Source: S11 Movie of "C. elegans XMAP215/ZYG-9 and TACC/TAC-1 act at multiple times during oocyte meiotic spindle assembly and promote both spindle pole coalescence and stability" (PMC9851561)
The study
The authors use fast-acting temperature-sensitive alleles of zyg-9 and tac-1, which encode partner proteins that regulate microtubules. They shift living worms between 15°C (permissive) and 26°C (restrictive) to ask when these proteins are needed in oocyte meiosis.

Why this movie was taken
It is one of the downshift experiments. A single tac-1(or455ts) oocyte, imaged inside the intact worm, is kept at 26°C and then moved to 15°C part-way through meiosis I spindle assembly. GFP::TBB-2 (beta-tubulin, cyan) marks microtubules; mCherry::H2B (histone, magenta) marks chromosomes. Single panel, 3D Imaris rendering of spinning disk confocal stacks taken every 10 s, played at 10 frames per second. The rendering is also rotated to show the microtubules in 3D, so not every frame need be a new time point. A green sphere is an added label for the downshift, not part of the cell. No clock is visible in the first or last frame; scale bar 1 µm.

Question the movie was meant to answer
How are the microtubules and chromosomes arranged before the downshift, and what do they do after it?

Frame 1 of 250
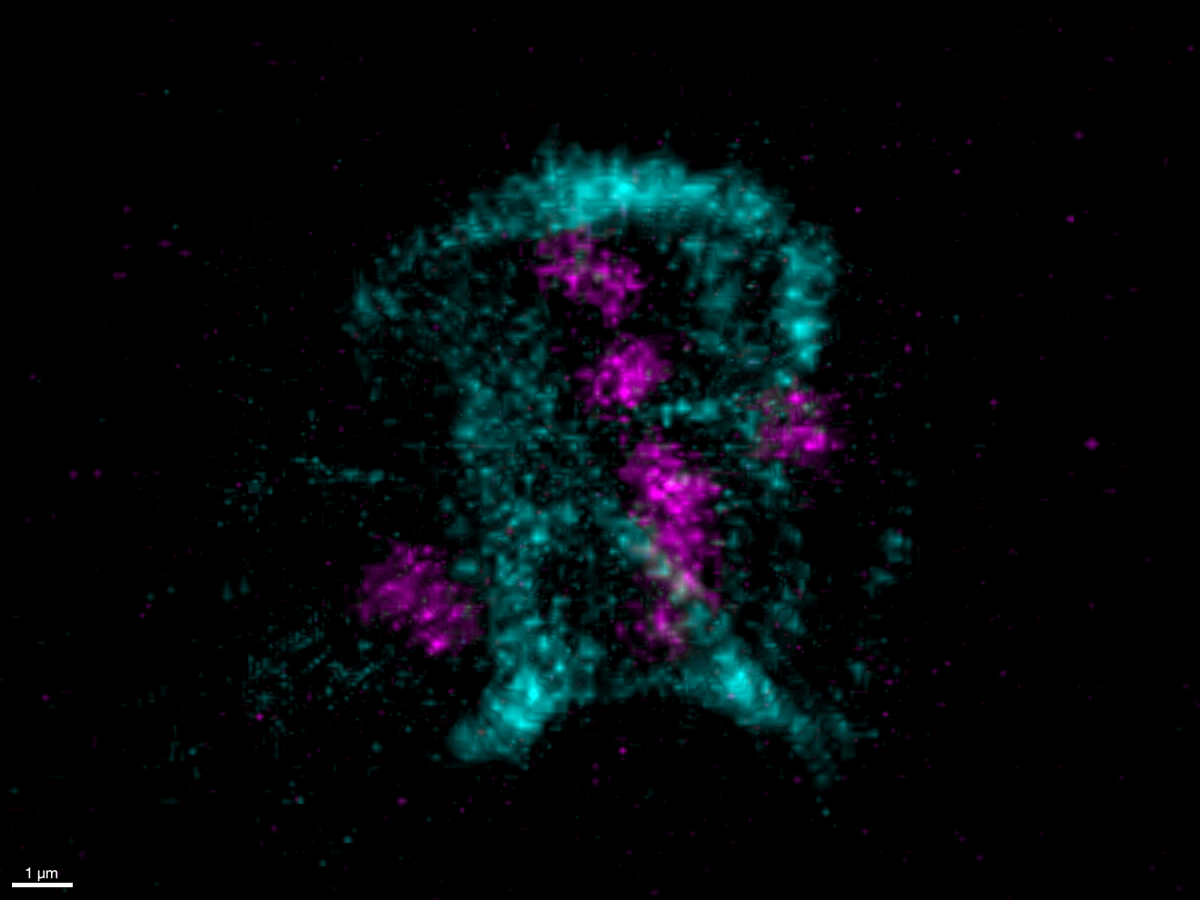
This is a *C. elegans* oocyte building its meiosis I spindle without centrosomes. Normally, after nuclear envelope breakdown, microtubules form a cage around the six bivalents (paired homologous chromosomes), then bundle, and their ends coalesce through several small poles into two, while the bivalents gather and align between them. TAC-1, a TACC-family protein, acts with ZYG-9, an XMAP215-family microtubule regulator. In oocytes depleted of either one, cage bundles are no longer kept to the periphery and can pass among the chromosomes, and in those lacking ZYG-9 microtubule levels rise and pole foci fuse and break apart (PMC7328010). Here the fast-acting tac-1(or455ts) allele should be inactive at 26°C, and cooling to 15°C should restore its function within the same oocyte. The test is whether a spindle begun without TAC-1 can still be reorganised.

The downshift label is absent, so this is presumably the 26°C state. The oocyte has microtubules but no bipolar spindle: tubulin is concentrated in a broken shell roughly 8–10 µm across, with a thick arc on one side and two stout bundles splaying outward on the other. Fainter tubulin forms a column through the interior and a strand reaching the central bivalents. The bivalents have not congressed. Several lie in a loose row through the interior, while two sit apart on opposite flanks, one of them beyond the column. The dense bundles could be mistaken for poles, but they do not converge on a shared axis with chromosomes between them.

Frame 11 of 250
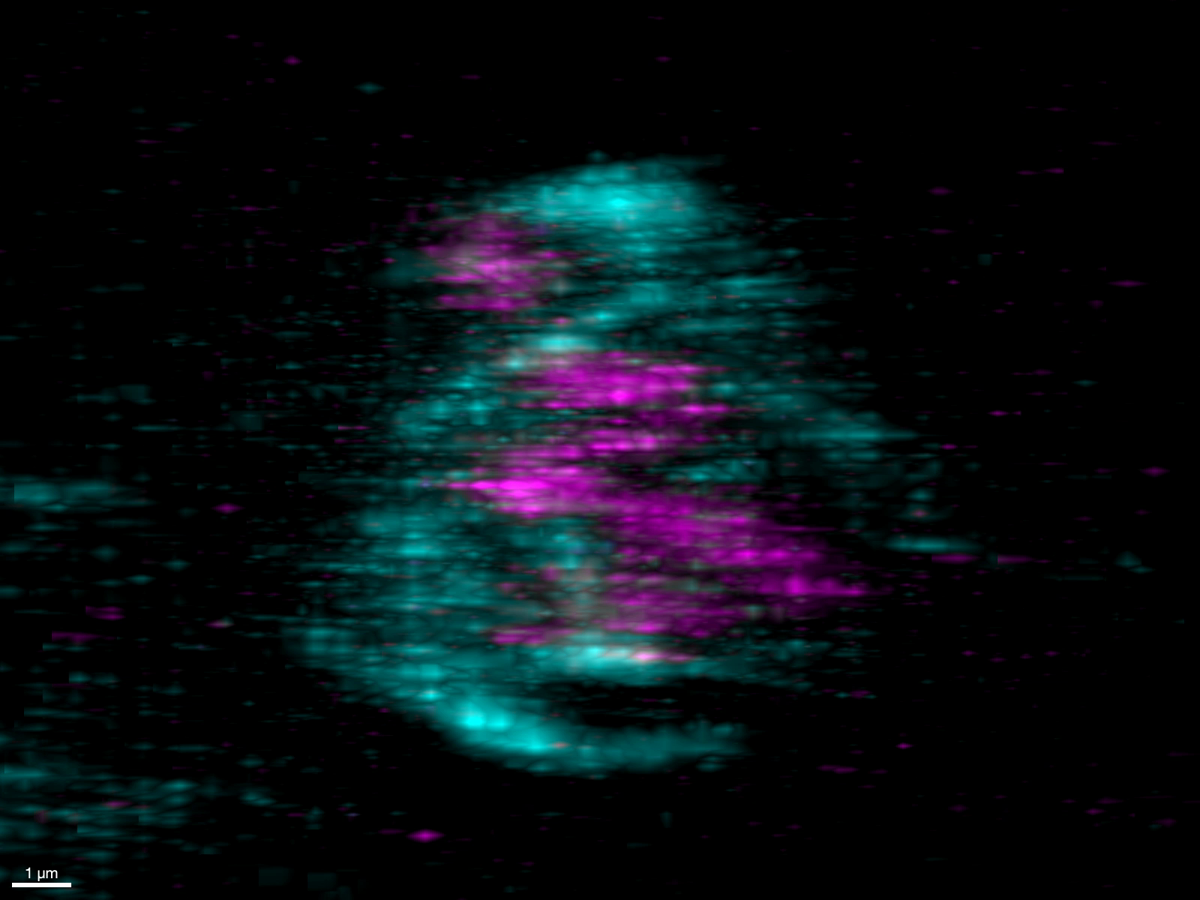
The spindle itself shows no resolvable change here. The volume is being turned to a side view, so the bivalents' apparent crossing past one another is parallax and not congression. All structures shift together and smoothly, and their stretching along the viewing depth reflects poorer axial resolution.

The turn shows that the oocyte has built a three-dimensional, cage-like assembly without poles. Tubulin curves over one end of the chromosome group, runs down one side as a diffuse sheet and wraps beneath the other end. The "two stout bundles" of my first note are therefore probably parts of curved sheets or bands, one of them seen near edge-on, rather than isolated rods. The bivalents are also dispersed in depth, and the apparent row slants through the volume, so there is no metaphase plate. With TAC-1 presumably still inactive, microtubules have assembled around the chromosomes but have not been gathered into two poles that could align them.

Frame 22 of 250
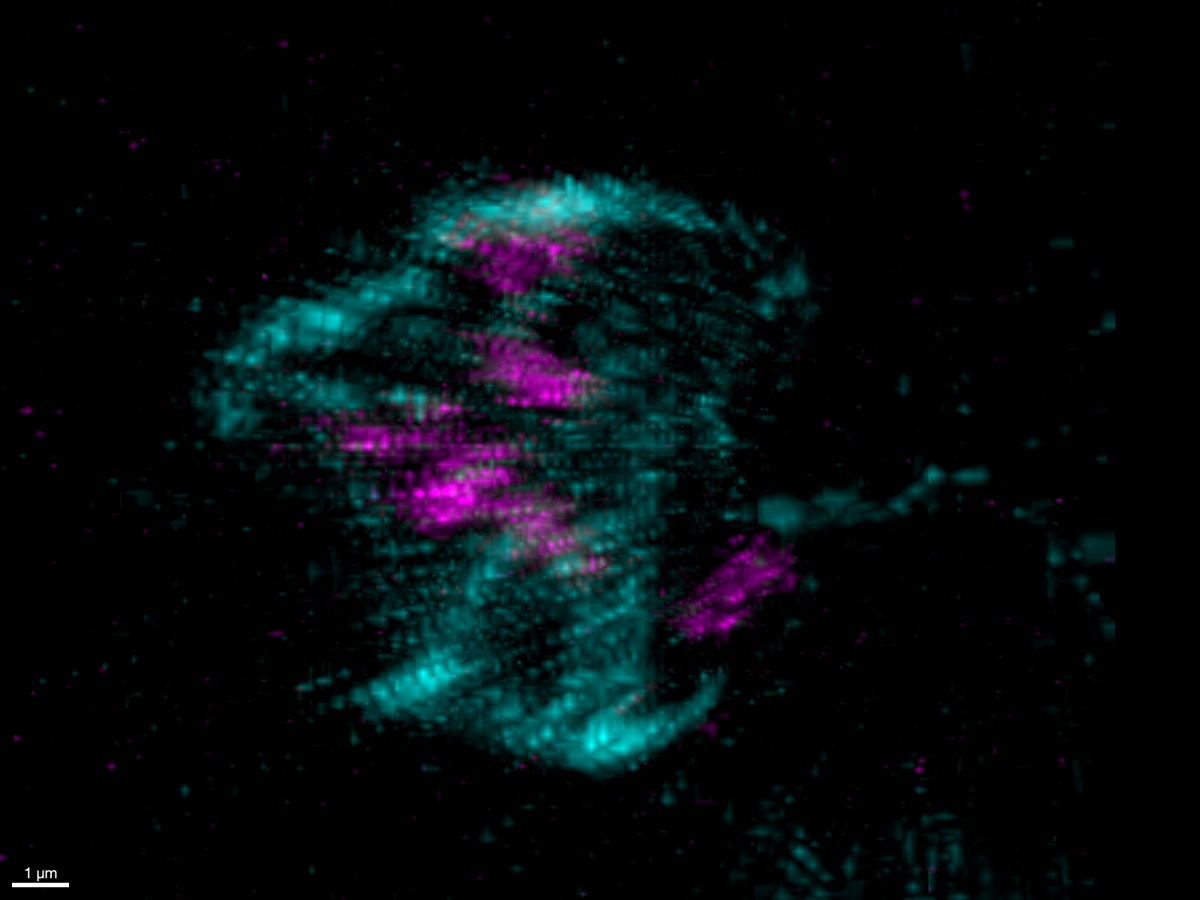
The oocyte still holds the same unpolarised assembly. The shell and bivalents keep turning together as one body, so the apparent spreading of the chromosomes comes from the changing view, with no sign that they are being moved.

Near face-on again, from another side, the H2B signal resolves into about six masses, matching the six bivalents expected. Four or five form a slanted, uneven series through the interior. One of these lies right under the thickest tubulin cap, while another bivalent sits well apart, on the far side of a diffuse tubulin wall. Tubulin forms several separate curved bands around a sparsely filled interior, which supports the cage reading. With several dense regions and no common axis, bivalents probably lack balanced, opposed forces to bring them to one plane.

A thin tubulin strand extends outward near the isolated bivalent. It may be a cortical bundle overlapping in projection, since no attachment is resolved.

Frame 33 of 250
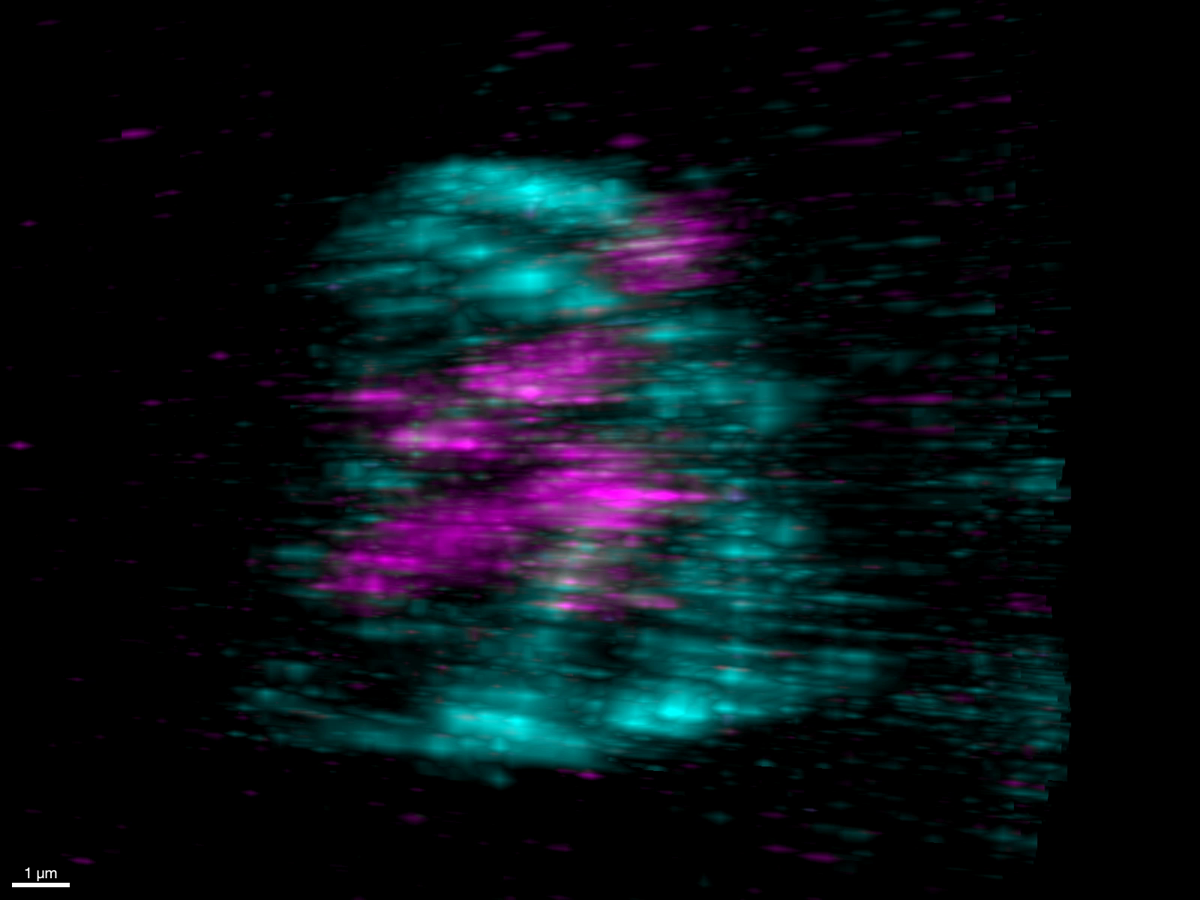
The oocyte has not reorganised its spindle. The rigid turn through face-on to another side view accounts for the apparent crowding of the bivalents, and there is no downshift label yet.

Passing face-on, the view refines the architecture. The outlying bivalent lies against the outer side of the diffuse tubulin wall, with the other bivalents on its inner side, so microtubules probably run between chromosomes and do not simply enclose them all. The thin strand separates widely from that bivalent as the volume turns, so it is not a fibre attached to it. From one of two dense tubulin foci at the end opposite the cap, a straight bundle runs inward to the central pair of bivalents, which overlap in depth. Its tip stays beside them as the view changes, so the proximity is probably real, although attachment is not resolved.

Without TAC-1, then, microtubules still bundle and approach chromosomes. Bundles passing through the chromosome space fit what is reported after ZYG-9 or TAC-1 knockdown, where they are no longer held at the periphery (PMC7328010). The dense regions have also not been gathered into two opposed poles: the two foci remain separate, and the broad cap is unfocused.

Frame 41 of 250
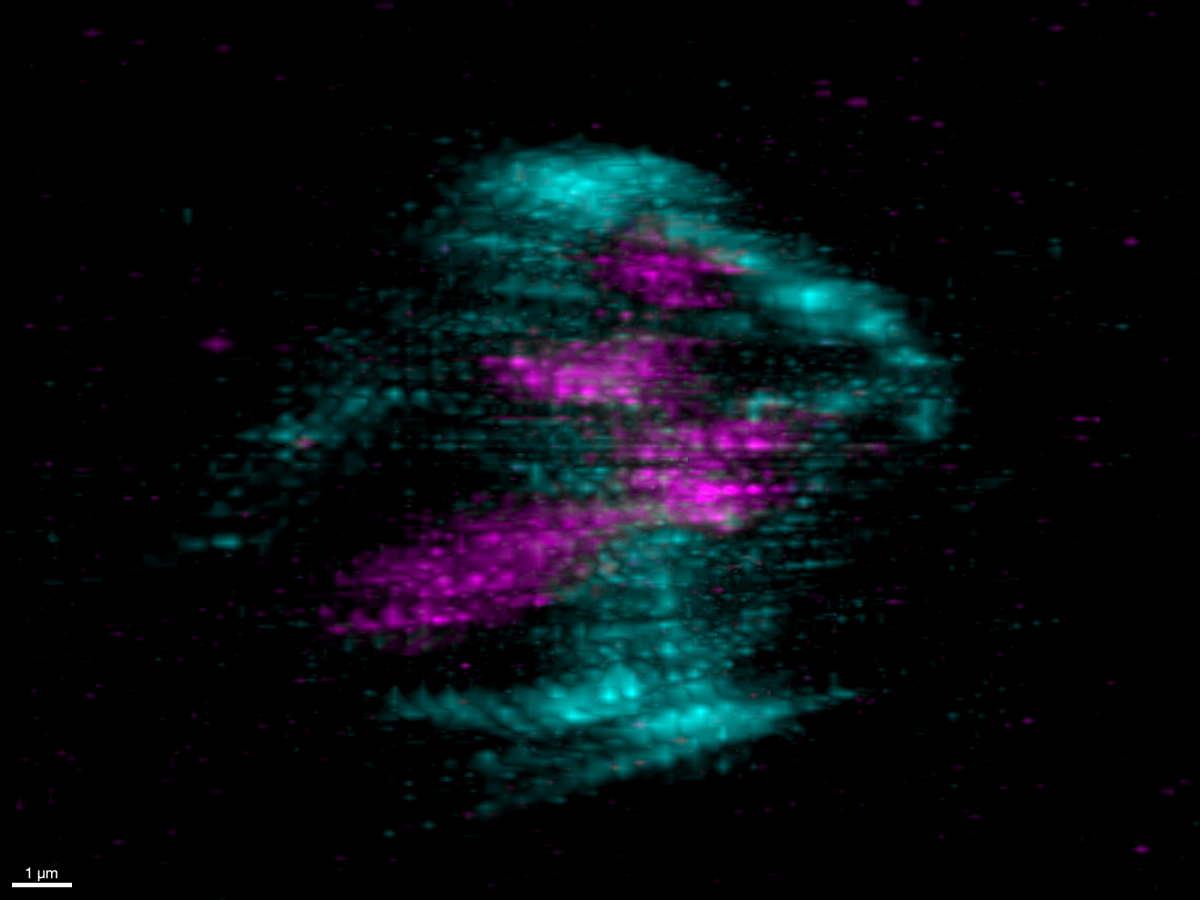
The oocyte's spindle still shows no resolvable reorganisation. Tubulin and bivalents continue to turn as one rigid volume, and no downshift label has appeared, so this is presumably still the 26°C state.

The new angle shows how continuous the cage is. The cap extends as a dense band down one flank to a hooked end, passing close over the uppermost bivalent. At the opposite end, the two tubulin foci now appear as elongated bands that overlap in projection, which should not be read as poles coalescing. Between them and the central bivalents lies a broad, diffuse column of tubulin, so the "straight bundle" of my last note may be part of a sheet or several loose bundles.

The bivalents remain staggered from beneath the cap to the far flank. Microtubules thus lie close to several chromosomes, but the long bands around them probably supply no focused, opposed poles to align them.

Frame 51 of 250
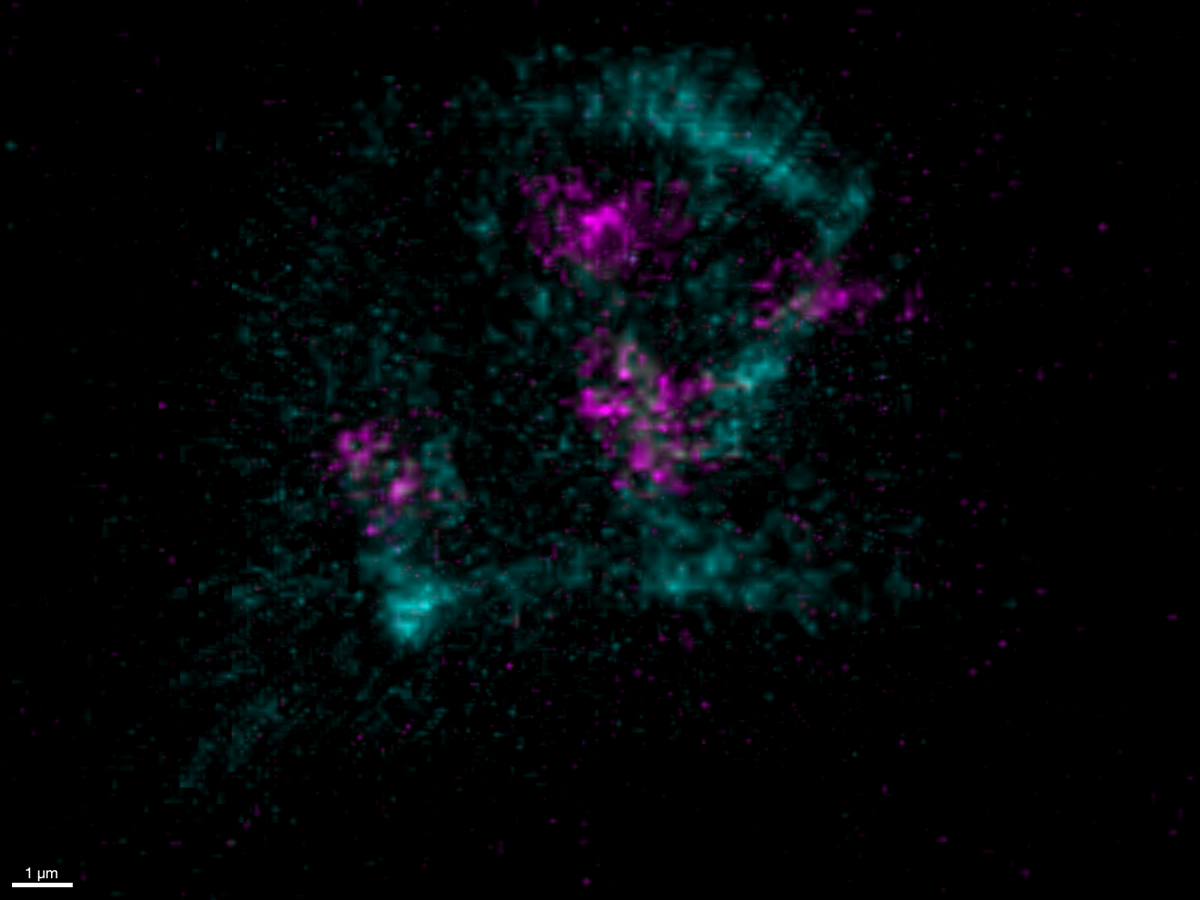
The oocyte's microtubules and bivalents now appear in a different arrangement. The rotation first returns face-on to its starting view with the cage intact. The scene then changes in a single step, too fast and too non-rigid to be more turning. Companion movies from the same study likewise rotate the first volume and then run forward, so this is probably the first later time point, and the real interval may be only about 10 s.

The face-on return separates a narrow bundle, running from one focus to the central bivalents, from a diffuse sheet above the other. My last note was therefore too ready to fold that bundle into a sheet. In the new arrangement, the cap is thinner, one compact focus remains beneath an outlying bivalent, and faint tubulin spans the region between the former splayed bundles. Another strand lies between the central chromosomes and the opposite flank bivalent.

H2B appears as about four masses, probably six bivalents overlapping, and they keep roughly their former order: a central group with one bivalent out on each flank. The cap and one focus also keep their places. The change may therefore be mostly the oocyte shifting and deforming around the cage, not remodelling of its microtubules. With no downshift label, this is presumably still 26°C, and there are still no two poles. The dimmer signal alone does not establish disassembly.

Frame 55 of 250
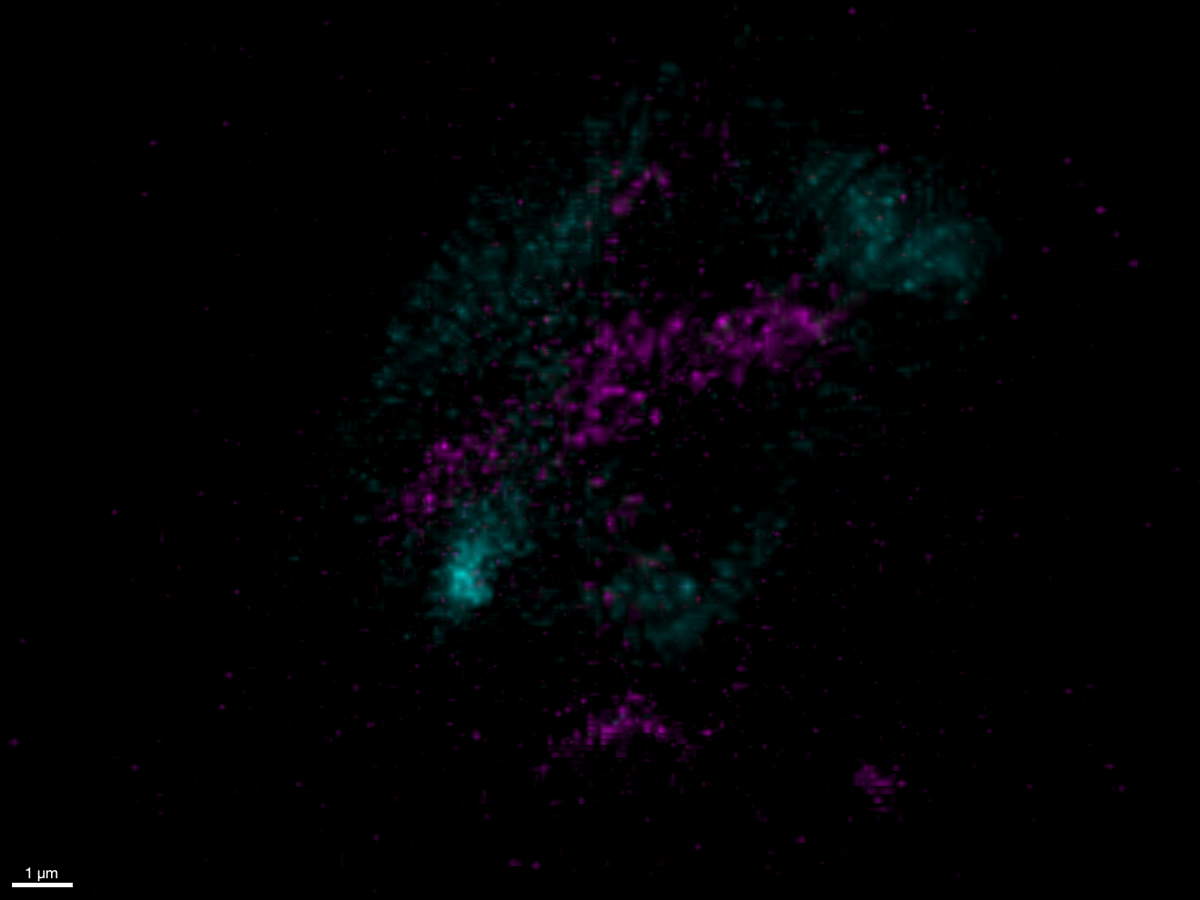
The oocyte's whole assembly is being displaced and distorted from one frame to the next, and it still has no two-pole spindle. These are probably successive stacks about 10 s apart.

First a broad cap spans the bivalents with splayed bundles below. Tubulin then forms a C-shaped shell with a short, intense bundle beside two compact bivalents, and finally only faint patches and one dense focus remain. The bivalents stay scattered, so the elongated H2B streak is probably several overlapping or blurred by motion, not a metaphase plate.

Such large shifts would be fast for spindle forces alone. Ovulation, which squeezes and turns the oocyte, is the likelier cause, distorting stacks captured slice by slice. Other downshifted tac-1 oocytes in this study go through similar deformation, in one case with a deep dimming, before their label appears. Tubulin and H2B fall together at the end, so the dimming need not mean microtubule loss. No downshift label has appeared.

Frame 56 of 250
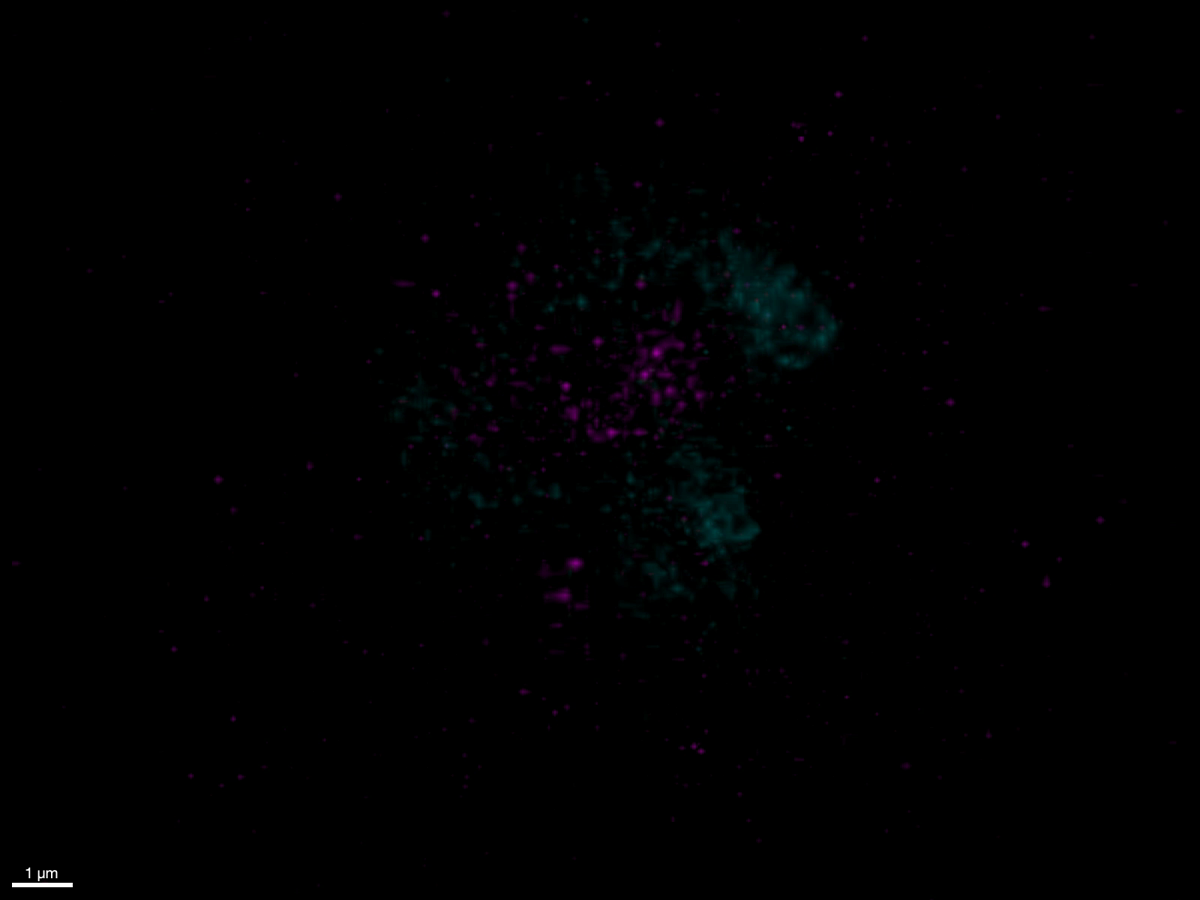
The oocyte cannot be shown to have altered its spindle over this step, because tubulin and H2B fade together. Microtubules can depolymerise within seconds, but histones bound to meiotic chromosomes would not be lost that fast. A shared cause is therefore more likely, probably the oocyte moving partly out of the imaged volume or out of focus. This strengthens my earlier caution that the dimming need not mean microtubule loss.

What remains is still unpolarised. Two diffuse tubulin patches flank a grainy central group of H2B, with sparse tubulin elsewhere, and a small pair of H2B spots lies apart. The dense focus seen a frame earlier is no longer evident. The two patches should not be read as new poles: neither is focused, and the chromosomes form no plate between them. The tighter H2B cluster is not evidence of congression either, since fainter bivalents may simply be undetected. With no downshift label, nothing here can be credited to restored TAC-1.

